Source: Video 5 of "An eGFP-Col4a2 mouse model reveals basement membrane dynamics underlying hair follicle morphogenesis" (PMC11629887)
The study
The authors made mice in which the endogenous collagen IV alpha 2 chain carries a fluorescent tag. They film pieces of embryonic back skin (taken at E12.5-13.5, cultured about 3 days) to follow the basement membrane and the epithelial cells on it, in normal medium or with a matrix metalloproteinase inhibitor (batimastat).

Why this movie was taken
It gives examples of tracked epithelial basal progenitors going through division in eGFP-Col4a2; mem-tdTomato explants. Green is eGFP-COL4A2 (basement membrane); magenta is mem-tdTomato (cell membranes). Coloured balls appear to be overlaid tracking marks; the meaning of each colour is not stated. Two-photon microscopy, a frame about every 30 min over 2 h. The file shows separate parts one after another, from different fields, so the printed clock (h:min:s) need not run continuously. The last frame of each part is held longer. Scale bar 5 µm. The caption does not say whether inhibitor was present.

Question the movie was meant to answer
When a tracked basal cell divides, where do its daughters lie relative to the basement membrane?

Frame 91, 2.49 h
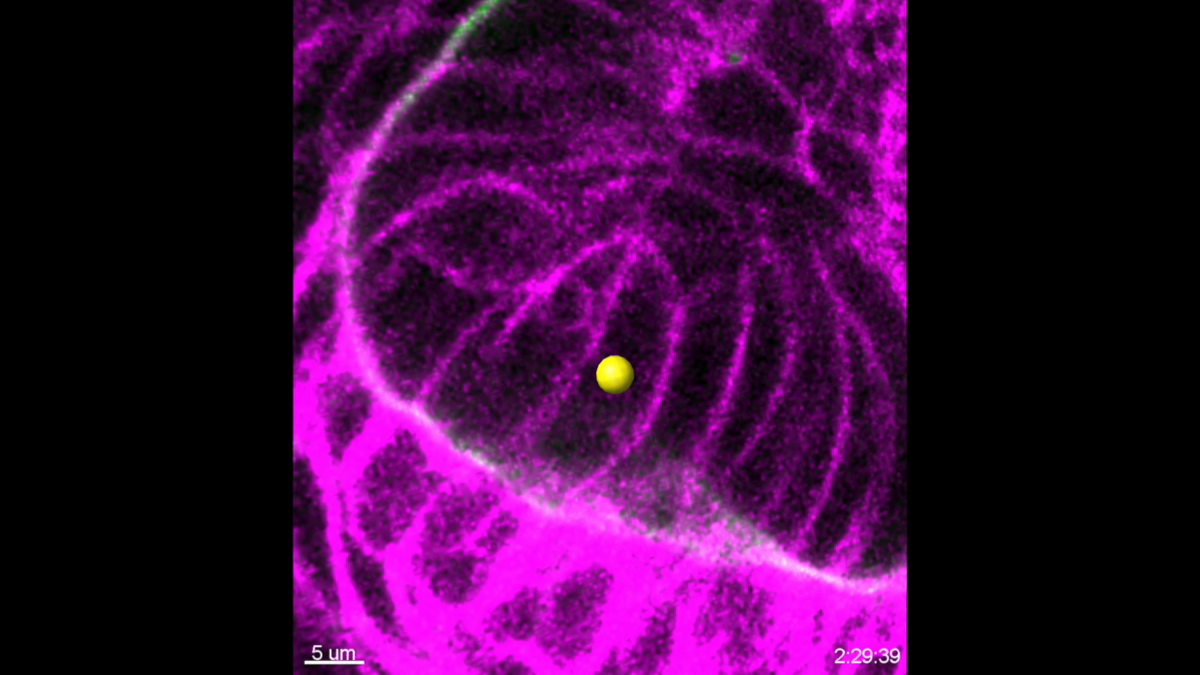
This is the growing tip of an embryonic hair follicle, where epithelial progenitors stand side by side on a basement membrane that separates them from the mesenchyme. The strongly mem-tdTomato-labelled, closely packed cells beneath are probably the dermal condensate, which signals to the epithelium. Collagen IV, reported by eGFP-COL4A2, forms the network that gives this sheet its mechanical strength, and basal cells normally grip the sheet through integrins. In other epithelia, elongated cells round up for mitosis, and the spindle's orientation helps decide whether both daughters keep basal contact or one is displaced inward. The opening title, "Perpendicular division", announces the authors' reading of this cell: they expect daughters stacked away from the sheet. The frames have to show whether that is so.

At present the tracked progenitor appears undivided: one mark lies in one tall cell, bounded by continuous lateral membranes that converge inward and run down toward the basement membrane. With no rounding and no new membrane across it, the cell is probably in interphase or not yet far into mitosis, though DNA is unlabelled. Its neighbours are similarly columnar and fan out over the curved tip. COL4A2 traces a continuous thin boundary along the flank and base; its hazy stretch near the tracked cell's foot is probably the sheet tilting through the optical section rather than a thickened or degraded matrix.

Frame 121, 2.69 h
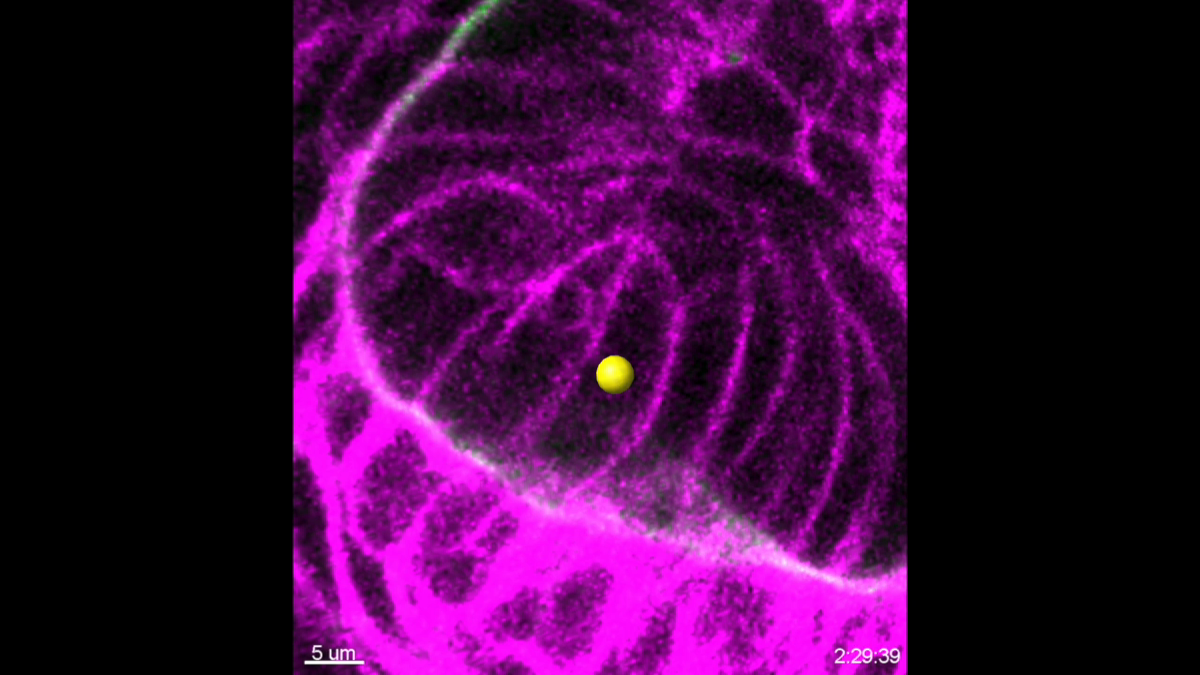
The progenitor and its basement membrane are seen here at the same biological moment as before: the printed clock still reads 2:29:39, and every mem-tdTomato membrane and the COL4A2 boundary are unchanged. No tissue time has passed, so this stillness is not evidence that the cell is paused in the cycle or that the collagen IV network is static. The tracked cell remains a single tall profile without rounding or a new membrane across it, and the question of where its daughters will sit stays open.

With samples about 30 min apart, the next real time point could show a large step. In many mammalian epithelial cells, mitosis takes roughly an hour or less, so rounding, spindle alignment and cytokinesis may be caught in only one or two images, or partly missed between them.

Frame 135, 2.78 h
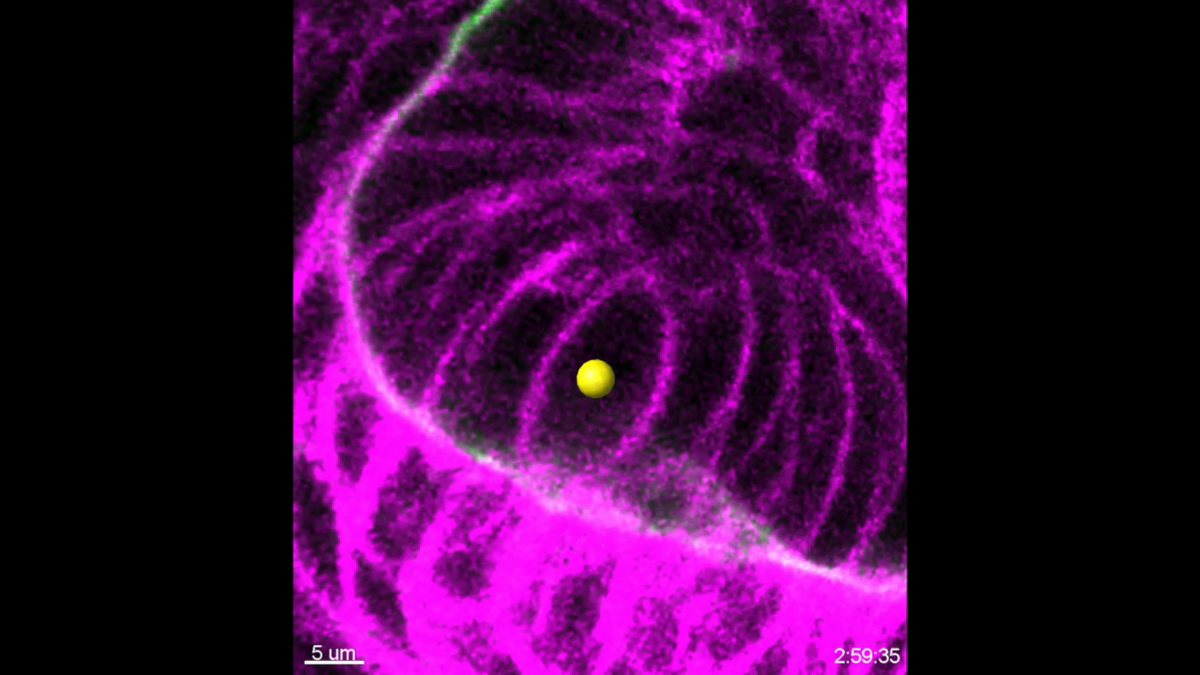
The tracked progenitor has become wider and rounder over this half hour, probably as it enters mitosis. Its lateral membranes, nearly parallel before, now bow apart from roughly 8 to 10 µm at mid-height, and its inner end has changed from a narrow peak to a blunt dome. In other epithelia, cortical actomyosin tension and osmotic swelling drive such rounding, making room for the spindle. A shifted optical section through a wider part of the cell could contribute, but the columnar neighbours on one side look almost unchanged.

No membrane crosses the cell, so it is still undivided. Its base still opens toward the COL4A2 sheet, suggesting that it rounds while staying basal, although the hazy, tilted matrix there hides the actual contact. The collagen IV boundary remains continuous. On the flank, a broad, rounded profile has given way to slender ones; that cell may have divided, elongated or left the plane.

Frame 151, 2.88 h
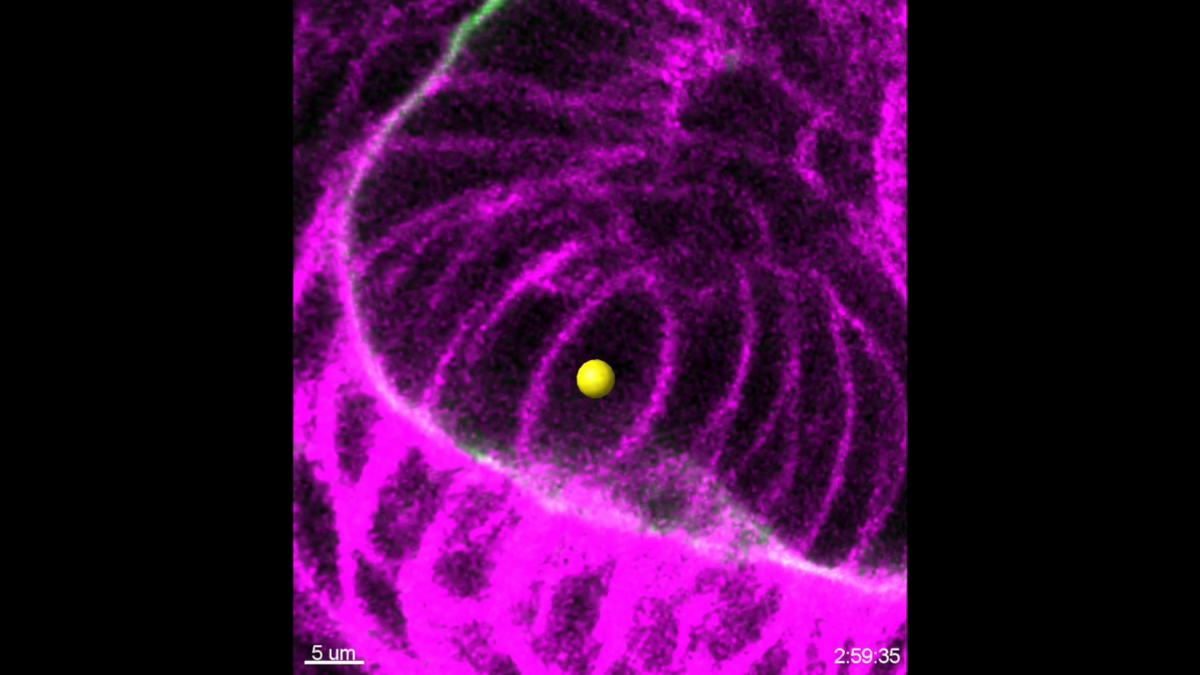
The tracked progenitor is still at the same biological moment: the printed clock remains 2:59:35, and neither its mem-tdTomato outline nor the COL4A2 boundary has changed. The lack of change therefore does not indicate a mitotic pause or a static matrix.

The held view does temper the earlier reading of rounding. The cell is about 10 µm wide but still roughly 15 to 16 µm from its domed inner end to the basal haze, so it is an oval rather than a sphere. That would fit early or partial mitotic rounding in a cell that keeps a basal attachment, but an interphase cell widened by its nucleus, or cut through a broader plane, could look similar without a DNA marker. No furrow or new membrane yet shows a division axis, so the frames alone do not yet test the perpendicular division that the title announces.

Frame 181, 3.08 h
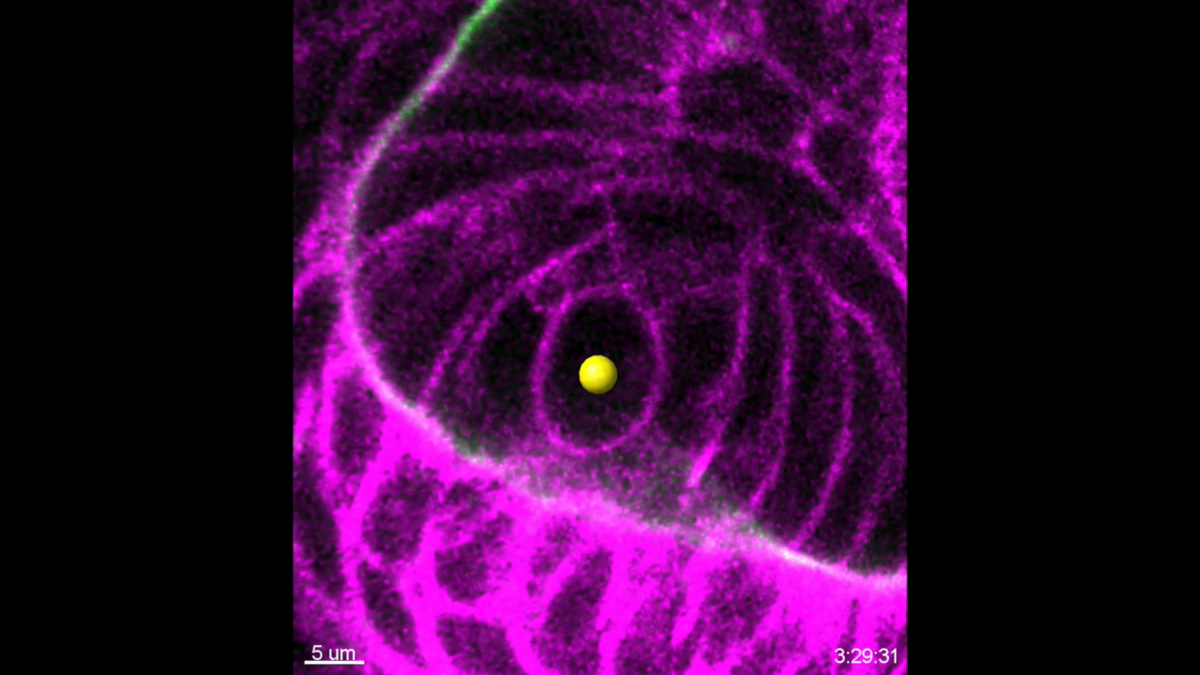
The tracked progenitor has now rounded much further, which strengthens the case that it is in mitosis. Half an hour ago its side membranes ran open-ended into the basal haze. Now mem-tdTomato encloses a smooth oval about 10 µm wide and 14 µm tall, with a curved lower edge. The cell has shortened rather than widened, as expected if cortical tension is drawing in its basal end, while its neighbours remain elongated.

In this plane, about 4 µm of hazy COL4A2 and membrane signal separate its lower edge from the brightest matrix line. The cell may have withdrawn part of its foot or kept a thin basal process. But the sheet probably tilts here, and COL4A2 haze reaches the cell's lower edge, so detachment is not shown. In embryonic mouse skin with another tagged collagen IV, rounded basal progenitors stayed attached through mitosis (PMC10557719), which makes continued contact more likely. The COL4A2 boundary shows no clear gap. Without a furrow or labelled spindle, the division axis is not yet visible.

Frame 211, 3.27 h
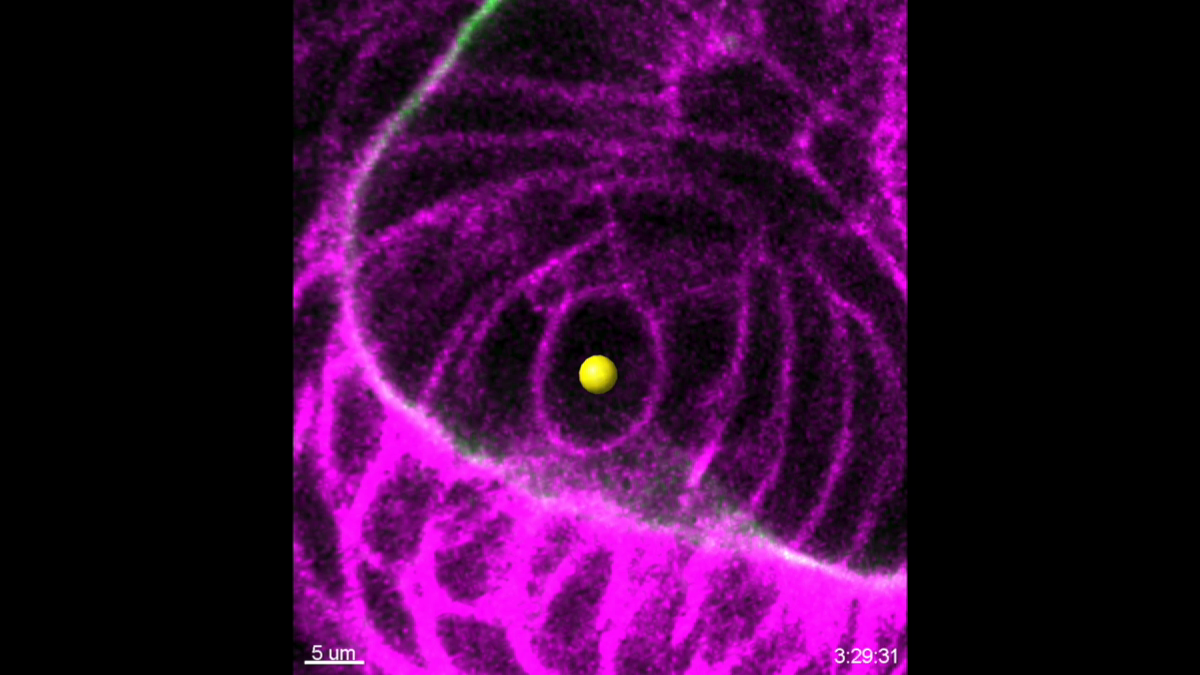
The rounded progenitor is still at the same biological moment: the clock reads 3:29:31, and its closed mem-tdTomato outline, its neighbours and the COL4A2 boundary are all unchanged. The stillness therefore says nothing about how long the cell stays rounded or whether the matrix is being remodelled.

The cell remains a single, undivided profile, about 1.4 times longer along the axis running from the basement membrane into the follicle than across it. In many cell types the spindle tends to align with a cell's long axis, and in early embryonic mouse epidermis basal cells that are taller and narrower in interphase divide perpendicular more often (PMC6592681). Both this cell's earlier columnar form and its present oval would therefore favour one daughter nearer the basement membrane and one farther inward. One optical section does not show the cell's full shape, and cortical polarity cues can override it. With no labelled spindle and no furrow, the next real time point must show which way the cell divides.

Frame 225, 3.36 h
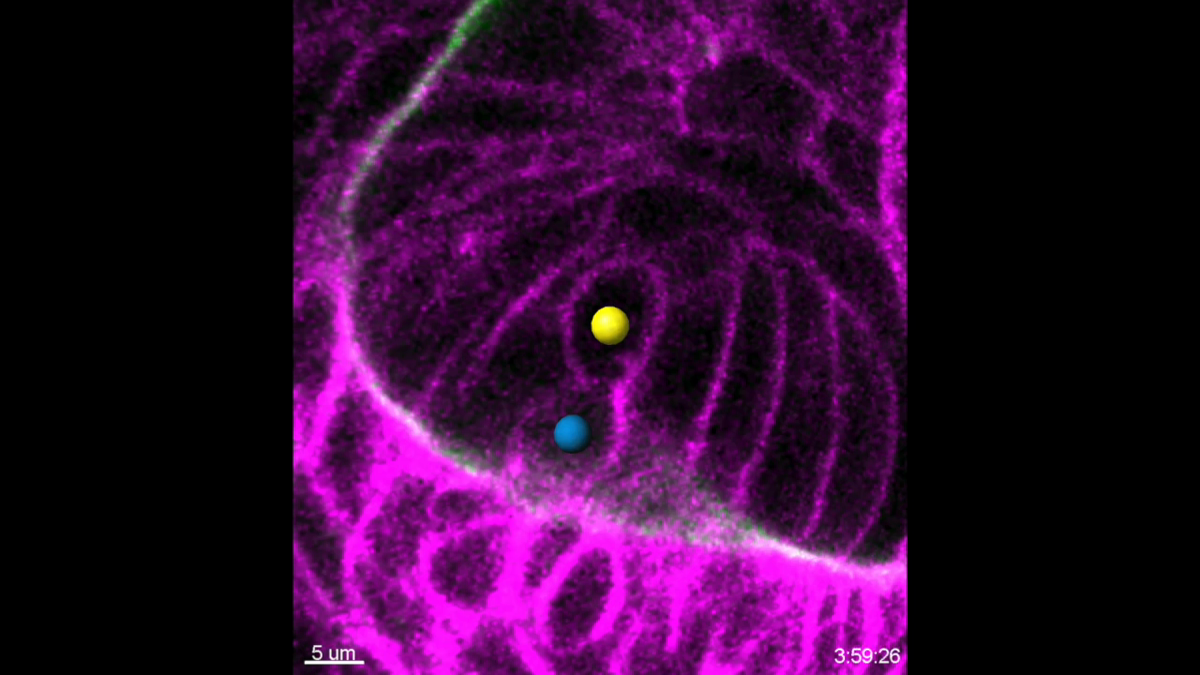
The progenitor has divided along an axis nearly perpendicular to the basement membrane, leaving one daughter basal and the other farther inside the follicle. The closed oval has been replaced by two mem-tdTomato profiles meeting at a narrow waist, each with its own mark, about 10 µm apart. Anaphase and furrowing fell between samples; whether abscission is complete cannot be seen. The axis lies within about 10 to 15° of the rounded mother's long axis, so her shape could account for it, though polarity cues could also have oriented the spindle.

The basal daughter opens into the hazy COL4A2 zone, its centre roughly 7 µm from the brightest matrix line, so it probably keeps or has regained matrix contact. The inner daughter's centre lies about 16 µm away. A bright membrane runs from its lower side along its sister toward the base; this could be a thin basal process or simply a neighbour's border. Inward placement therefore does not yet prove loss of contact or a change of fate. The COL4A2 boundary remains continuous, with no visible breach accompanying the division.

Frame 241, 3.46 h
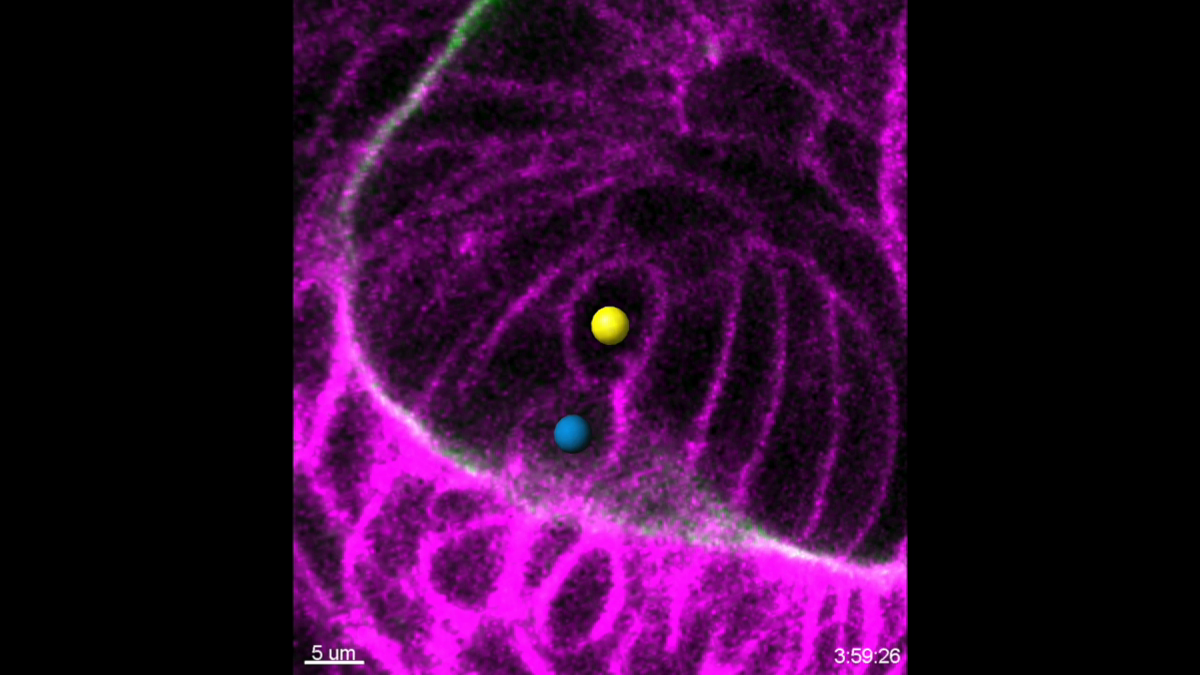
The two daughters are still at the same biological moment: the clock reads 3:59:26, and their membranes and the COL4A2 boundary are unchanged. The arrangement of one daughter basal and one inward is therefore a single snapshot, probably soon after furrowing, and not evidence of a settled position.

The held view does sharpen the question of contact. The inner daughter tapers on one side into the bright mem-tdTomato strand that runs past its sister into the basal haze. The strand is brighter than most lateral borders nearby, as expected if a thin basal process lay against other membranes, though tightly apposed borders of the sister and a neighbour would look the same. The difference matters: in embryonic mouse epidermis, inner daughters of oblique divisions that keep a basal endfoot swing back toward the sheet, whereas daughters of perpendicular divisions almost never keep one (PMC6959978). The axis here is perpendicular, which makes a border the simpler reading. The membrane between the sisters is faint and partly open in this plane, so cytokinesis may be incomplete or the interface may tilt.

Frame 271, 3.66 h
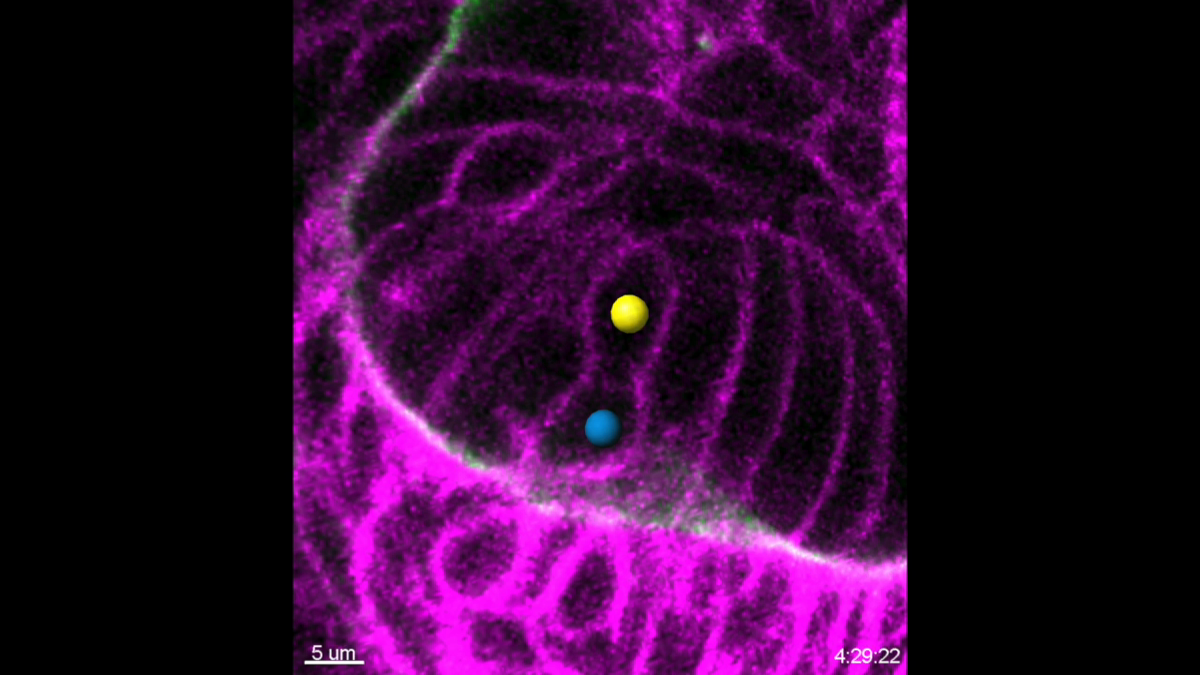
At the next sampling the daughters, now 30 to 60 min old, keep their stacked arrangement, one basal and one farther inside the follicle. Their marks remain about 10 µm apart, and the inner one lies about 17 µm from the brightest matrix line, no nearer than before, so this movie gives no sign of reinsertion beside its sister.

Both cells are changing shape, probably as mitotic tension relaxes and they re-adhere to neighbours. The basal daughter has broadened into a wedge, with mem-tdTomato now marking its sloping side and a lower edge about 4 µm from the brightest COL4A2 line, consistent with spreading along the tilted sheet. The inner daughter is slightly taller and narrower, tapering toward its sister. The strand earlier considered a possible basal process now reads more simply as the basal daughter's side border, although a thin process there or outside this plane remains possible. No distinct membrane crosses the waist, so separation is still unproven. Some flank profiles also changed, so a shifted section may contribute. The COL4A2 boundary remains continuous.

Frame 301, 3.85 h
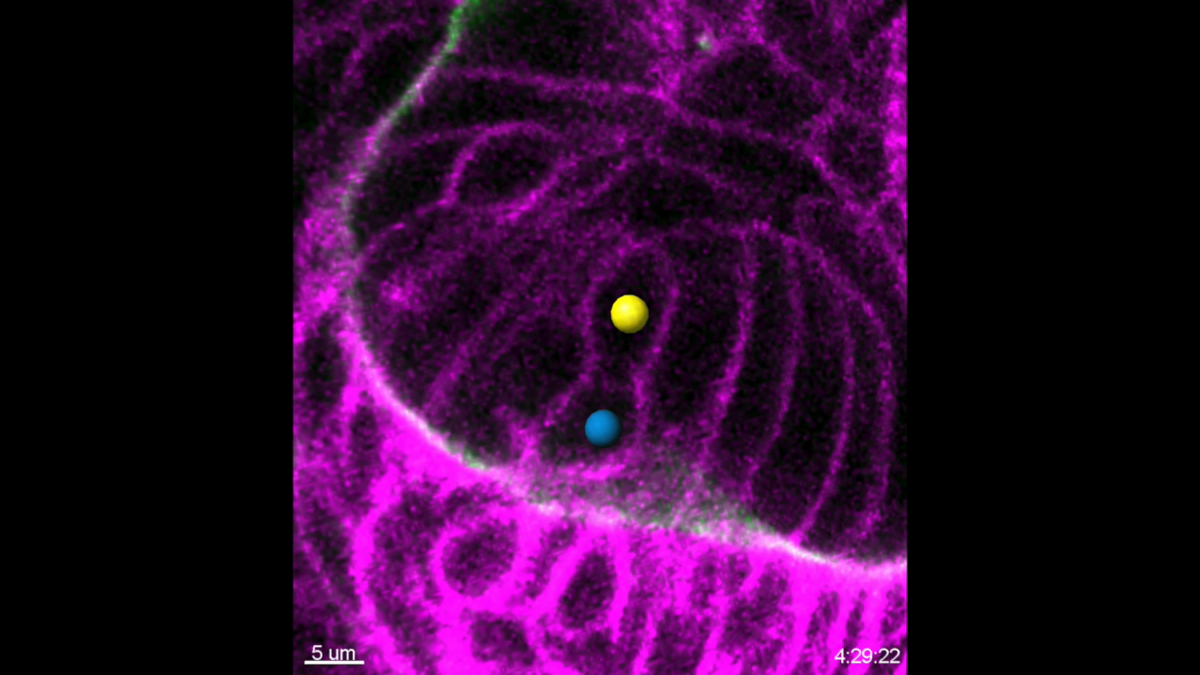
The two daughters are still at the same biological moment: the clock reads 4:29:22, and their mem-tdTomato outlines and the COL4A2 boundary are unchanged. The hold therefore says nothing about whether the stacked arrangement is stable. The clock has now covered two hours since 2:29:39, so this is probably the end of this example.

For this progenitor, the visible answer is one daughter body beside the basement membrane and one inward, across a collagen IV sheet with no evident breach. In embryonic mouse epidermis, most reorientation of a sister pair happens within about 30 min of anaphase and little follows after an hour (PMC6959978). If the follicle behaves alike, this pair, 30 to 60 min after division and still perpendicular, will probably stay stacked for now. A later return to the matrix cannot be excluded, particularly if a thin process outside this plane tethers the inner cell. Position alone does not show that it has begun to differentiate.

